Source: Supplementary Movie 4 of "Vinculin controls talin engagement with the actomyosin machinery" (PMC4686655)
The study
The authors express altered forms of talin and vinculin, two proteins linking integrins to actin, in cultured cells, and test how they affect focal adhesions, cell shape and force.

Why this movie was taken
It follows talin turnover by fluorescence loss after photoactivation (FLAP). NIH3T3 mouse fibroblasts on fibronectin express full-length talin (TalinFL) tagged with photoactivatable GFP, which becomes fluorescent after a 405-nm pulse in a chosen region. Three panels, left to right: TalinFL without vinT12; with mCherry-tagged vinT12, a constitutively active vinculin; with vinT12-A50I, the same vinculin with a mutation that reduces talin binding. Greyscale is presumably the GFP signal; mCherry does not appear to be shown. The coloured inset in each panel appears to be a surface plot of fluorescence intensity. Spinning disk confocal; a pre-activation view ("Pre-activated"), then images every 10 s for 5 min after photoactivation (clock in min:s). Scale bar 5 µm.

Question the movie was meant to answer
How does photoactivated talin fluorescence in focal adhesions change over time, and does it differ among the three conditions?

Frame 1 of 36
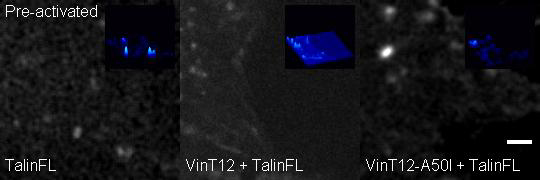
Each fibroblast grips fibronectin through integrins, and talin couples these receptors to actin: its head binds the integrin tail, while its rod binds actin and, when stretched by actomyosin force, opens cryptic sites for vinculin. In focal adhesions studied elsewhere, talin is not fixed in place but exchanges with a cytoplasmic pool, so an adhesion can outlast its individual molecules. VinT12 lacks the autoinhibition that normally keeps vinculin closed, so it should bind talin readily and might hold it in the adhesion; A50I weakens that contact and tests whether any such effect needs direct talin binding. Photoactivation will mark only the talin present in the chosen region at one moment. Because arriving talin is mostly dark, later signal loss should chiefly report departure, with some contribution from bleaching.

For now nearly all the tagged talin is still dark, so the adhesions can hardly be picked out even though they are presumably already assembled; only near the margin of the vinT12 cell do a few faint streaks rise slightly above the haze. The cells give a dim haze, enough to reveal a cell margin with vinT12 and with A50I. The scattered puncta, including one bright spot in the A50I cell, are probably autofluorescent vesicles or prematurely activated talin. This sets the background, not how much talin each adhesion holds.

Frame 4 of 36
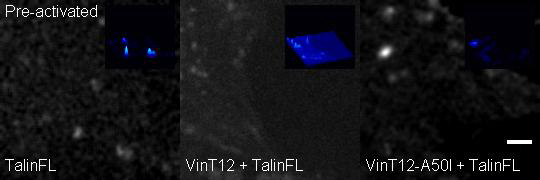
The tagged talin remains dark in all three cells, with no sign of new activation. The imaging light itself is therefore not visibly switching on the fluorophore, so a clear rise after the 405-nm pulse can be credited to the pulse. The haze and the inset peaks only flicker, which says nothing about talin exchange.

The puncta, including the bright one in the A50I cell, keep essentially the same positions. They are therefore not travelling quickly through the cytoplasm, though the unclocked interval is too short to separate docked vesicles from prematurely activated talin held in adhesions. The faint streaks near the margin of the vinT12 cell persist. These could be adhesions carrying a trace of activated talin, but membrane folds would look similar.

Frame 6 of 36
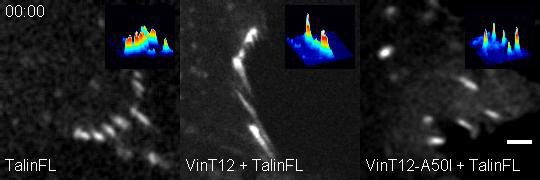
The 405-nm pulse has made talin already sitting in the adhesions visible, so this sudden rise is photochemical conversion, not recruitment or adhesion assembly. In the TalinFL cell, talin marks a row of short, separate adhesions; with vinT12 it fills longer, partly merging ones along the cell margin; with A50I it marks a few discrete streaks in and beside a protrusion. Elongation like this is typical of adhesions aligned with actin bundles under tension. The larger vinT12 adhesions would fit active vinculin stabilising them, but one cell cannot show that, and brightness between panels depends on expression, activation and scaling.

In the A50I protrusion the haze between adhesions also rises, probably unbound or membrane-associated talin activated alongside the bound pool. The A50I cell's bright spot barely changes, so it was not a newly activated adhesion. The vinT12 cell's faint marginal streak roughly overlaps a lit adhesion, supporting pre-existing adhesion there. Departure can now be timed from this zero point.

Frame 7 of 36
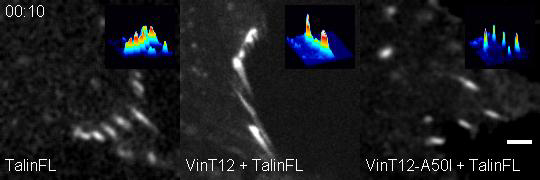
In the A50I cell, the activated talin that was not held in adhesions is probably already dispersing. The haze across the protrusion loses about a quarter of its rise within ten seconds, while the adhesions keep their shape. Free talin can diffuse into the rest of the cell in seconds, whereas talin held by integrin and actin must first unbind, so the early decline probably mixes a fast cytoplasmic phase with the start of slower release.

The two mechanisms already look unequal among the A50I adhesions. The three streaks in and beside the protrusion dim only as much as the haze around them, so the talin bound there has not measurably left. The small inner adhesion and the lowest streak lose nearly a fifth beyond the haze, which may be early release or free talin lying over them. The bright spot that the pulse did not create hardly changes.

With vinT12, the marginal adhesions look almost unchanged, consistent with retained talin. Most TalinFL adhesions also keep their signal, while those at the inner end of the row and at the lower edge dim by about 15%, which is hard to separate from noise. One interval cannot rank the three conditions.

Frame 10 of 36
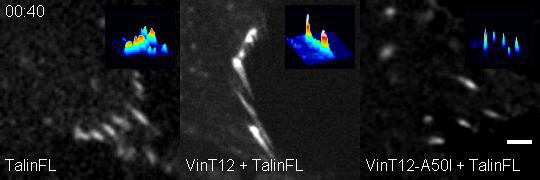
Talin is probably now exchanging out of adhesions that themselves stay in place. Between 10 and 40 s the TalinFL row loses roughly a tenth to a fifth of its signal in most adhesions and its inset peaks fall. The A50I adhesions fade unevenly: the streak at the protrusion's edge and the lowest one lose about a quarter, while the long upper streak only loses the haze around it. Both sets keep their positions and outlines. Marked molecules are apparently leaving while dark talin takes their place, as expected for turnover rather than disassembly. The A50I protrusion's haze sinks back to its level before the pulse, so most free talin has probably dispersed as bound talin starts to release.

With vinT12, the adhesions hold nearly all their signal. If imaging exposure was similar, bleaching alone is unlikely to explain the fading elsewhere. Active vinculin probably slows talin's departure by binding its exposed rod sites, and the A50I fading fits a need for that contact, although near-saturated display could hide a small vinT12 loss.

A pair of puncta below the TalinFL row, already visible before the pulse, brightens while the row fades. It may be an adhesion recapturing released talin, or a vesicle coming into focus. The A50I cell's bright spot drops abruptly between 20 and 30 s, unlike the adhesions, perhaps as a vesicle leaving focus.

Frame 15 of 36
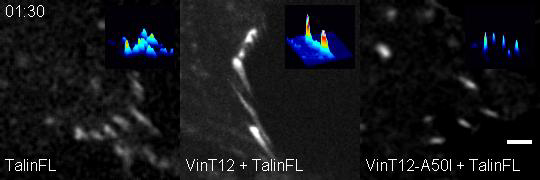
Talin keeps leaving the TalinFL adhesions, while the adhesions themselves stay anchored. Between 40 and 90 s the row falls from about 80% to 60% of its starting signal and most inset peaks sink, but the streaks hold their positions and orientation. This fits continuing unbinding, with dark talin probably replacing the marked molecules, rather than disassembly.

The A50I adhesions also fade, from about 80% to 70% on average, most clearly the small one at the inner end of the group. The long upper streak, which had kept its signal until now, begins to dim as well. The haze falls below its level before the pulse, so dispersal of free talin no longer explains it and some bleaching or a display shift must contribute in this cell.

With vinT12, a first small loss appears: the bright adhesions dim by a few per cent and the thinner streaks between them by about an eighth. The bright cores are partly saturated on this display, so the thin streaks are the better guide. Talin there is strongly retained but not fixed, or bleaching is beginning to show. Active vinculin may be holding talin by bridging its rod to actin, making simultaneous release from integrin and actin less likely.

The A50I cell's bright spot recovers over this interval, so its earlier drop was not permanent loss; a vesicle shifting through focus remains plausible.

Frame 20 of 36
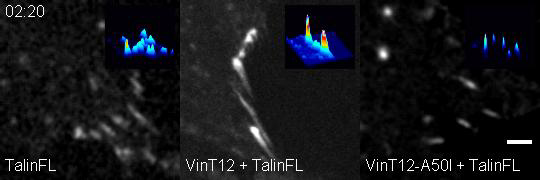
Talin loss slows somewhat in the TalinFL cell and continues gently in the A50I cell. Between 90 and 140 s the TalinFL adhesions go from about 60% to 50% of their starting signal, with the longest streak losing the most and several others changing within their flicker. The A50I adhesions fall from nearly 70% to about 60% but stay distinct. The marked molecules that remain may be enriched for slowly releasing talin, since the quickly released ones leave first, but so small a change in pace is also compatible with one steady rate of loss, to which bleaching would add.

With vinT12, the adhesions and their finer streaks dim by only about 5% in the same time, to roughly nine-tenths of the start. Talin retention therefore extends beyond two minutes, as expected if active vinculin stabilises the bound state, with slow release or bleaching underneath.

Deeper in the A50I cell, a diffuse punctum sharpens into a compact spot by 120 s while the neighbouring bright spot becomes rounder. Such changes fit vesicles shifting or crossing focus better than anchored adhesions.

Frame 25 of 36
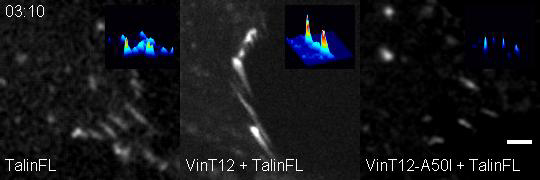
Talin continues to leave the TalinFL and A50I adhesions, with no sign that only a firmly held remnant is left. Between 140 and 190 s the TalinFL adhesions fall from about half to 40% of their starting signal. One streak at the upper end of the group, which had kept its talin better than most, weakens by more than a third and looks patchier, while its neighbours stay distinct. Adhesions in one cell may therefore differ in when they release talin, perhaps with local tension or age, although at this low signal noise could also make a streak look broken.

The A50I adhesions lose about a quarter of what they had left, the longer streaks included, so the gentler loss just before did not mark a lasting slow phase. The small inner adhesion is now faint, at roughly 40% of its start. It had less marked talin to begin with, and fading cannot show whether it exchanged its talin or disassembled.

With vinT12, every adhesion keeps its outline but dims a little further, to about 85% of its starting signal past three minutes. This strengthens the case that active vinculin slows talin's departure and that A50I, with weaker talin binding, does so less well, though each condition is still represented by one cell.

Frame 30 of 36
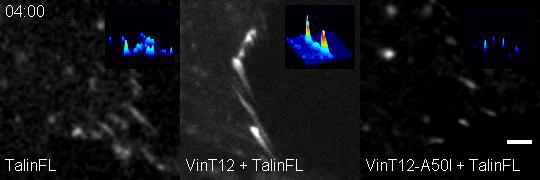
Talin release goes on slowly in the TalinFL adhesions, leaving about a third of the marked signal by four minutes. Between 190 and 240 s the row dims, most clearly in the streak beside the longest one, which itself stays distinct. The patchy adhesion at the upper end flickers while drifting slightly lower, and it now retains a share like that of its neighbours. It released its talin later than they did and has caught up, so it does not seem to bind talin less firmly.

In the A50I cell, the longer streaks thin and fade to about 40% of the start on average but stay in place, so their scaffold probably persists while marked talin leaves or bleaches.

With vinT12, bright adhesions and fine streaks alike lose a few per cent more, reaching just under 80% at four minutes, with no change of outline. Most marked talin there stays bound longer than the movie has yet sampled, consistent with active vinculin slowing its exit. The steady, shallow decline could be real exchange or bleaching. In the other cells too, the remaining signal is still falling and shows no clear plateau, so a separate long-lived pool is not demonstrated.

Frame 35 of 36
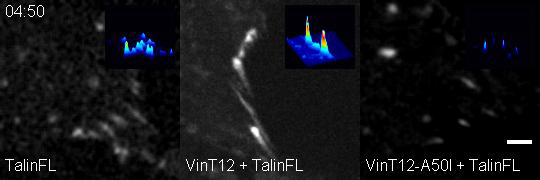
Talin release in the TalinFL and A50I cells is nearly at the limit of what this signal can resolve. Between 240 and 290 s the TalinFL adhesions average only a little lower, near 30% of the start; the longest streak and the outermost lower adhesion fade most, while the tallest inset peak merely fluctuates. That peak comes from the inner end of the row, where a punctum was already present before the pulse, so part of it is older signal. The A50I streaks and inset peaks weaken to about a third of the start but remain in place. Both cells thus still hold some marked talin in anchored adhesions almost five minutes after the pulse, perhaps more slowly exchanging molecules, with bleaching probably adding to the loss.

With vinT12, the adhesions dim by about 5% of their starting signal, to nearly three-quarters. Together with the A50I fading, this supports active vinculin retaining talin through direct binding, within the limits of one cell per condition. Retention need not mean that each molecule stays bound: talin that unbinds and is quickly recaptured by nearby sites in the same adhesion would also keep the signal there.

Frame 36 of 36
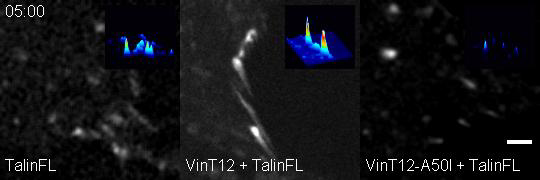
No further talin exchange can be resolved in this last ten seconds. The longest TalinFL streak looks patchier, but its neighbours stay put and some inset peaks rise while others fall, which is flicker around a small remaining signal. The A50I streaks remain faint but in place, and the vinT12 adhesions do not change beyond a few per cent.

Over five minutes, then, marked talin fell gradually to about 30% of its starting signal in the TalinFL and A50I cells, but only to about 70–75% with vinT12. The simplest reading is that open vinculin prolongs talin's stay by binding it directly and linking it to actin, and that A50I loses much of this effect. Differences in adhesion size, vinculin expression or display scaling between these single cells could also contribute, so the rates need measuring across many adhesions.

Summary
Talin links fibronectin-bound integrins to actin, and single talin molecules can be replaced while the adhesion persists. Before activation almost all tagged talin was dark. At time zero the pulse revealed talin in existing adhesions: short separate streaks in the TalinFL cell, longer, partly merged ones along the margin with vinT12, and a few discrete streaks with A50I.

The haze in the A50I protrusion returned to its level before the pulse by about 00:40, probably as unbound talin dispersed. TalinFL and A50I adhesions faded throughout while staying anchored, which fits marked talin being replaced by dark talin. With haze and prior signal subtracted, TalinFL adhesions kept about 60% at 01:30 and a little over a quarter at 05:00; A50I adhesions kept nearly 70% and about a third. The decline was close to a single steady fractional rate, so a separate slow pool is not established. With vinT12, adhesions held their signal for about 40 s, then dimmed evenly to roughly 70–75%; slow release or bleaching could explain it. Active vinculin probably prolongs talin's stay by binding its rod and bridging it to actin.

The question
Photoactivated talin declined in all three cells, but to different extents: TalinFL and A50I adhesions lost about two-thirds or more of their signal by 05:00, and vinT12 adhesions about a quarter to a third. Frames 7, 15, 30 and 36 show this, with frame 1 as the baseline. A50I resembled TalinFL more than vinT12, which supports a need for direct vinculin–talin binding. Other cells filmed in the same study show the same vinT12 contrast, and a later study found slower talin loss with vinT12 than with normal vinculin across many adhesions, and that A50I blocks vinculin recruitment to talin (PMC7039207).

The movie answers the question partly. The contrast with vinT12 is clear, but each condition is one cell, the TalinFL and A50I adhesions overlap and cannot be ranked, and saturated bright cores hide some vinT12 loss; the unsaturated thin streaks fell by about 30%. Bleaching and vinculin levels are not shown. The A50I haze ended below its starting level, so bleaching or display changes contribute there. Rates would need background-corrected measurements from many adhesions.

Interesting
First, two bright TalinFL spots at 05:00 lie on puncta present before activation. The one at the inner end of the row makes the tallest inset peak and is partly older signal. The pair below the row nearly doubled in the first minute while the row faded. It may be an adhesion recapturing released talin, or a vesicle coming into focus. Confidence is moderate that the puncta contribute and low on the cause; co-imaging paxillin and vesicle markers would test it.

Second, adhesions in one cell faded unequally. The long upper A50I streak held its talin for 40 s and kept over 40% to the end, whereas the lowest streak fell to about a fifth. Adhesion size, age or tension could set talin's residence time, but starting brightness and haze differ, so confidence is low. Normalised decay per adhesion, with a tension sensor, would test this.

Third, vinT12 adhesions kept their outlines, with signal centres moving less than about 0.5 µm, while several TalinFL adhesions shifted their signal by up to about 1 µm, some toward the inner end of the adhesion. That could be sliding or uneven loss along the adhesion, and marked talin cannot reveal new growth. Confidence is low; following paxillin for an hour, with and without a myosin inhibitor, would test it.

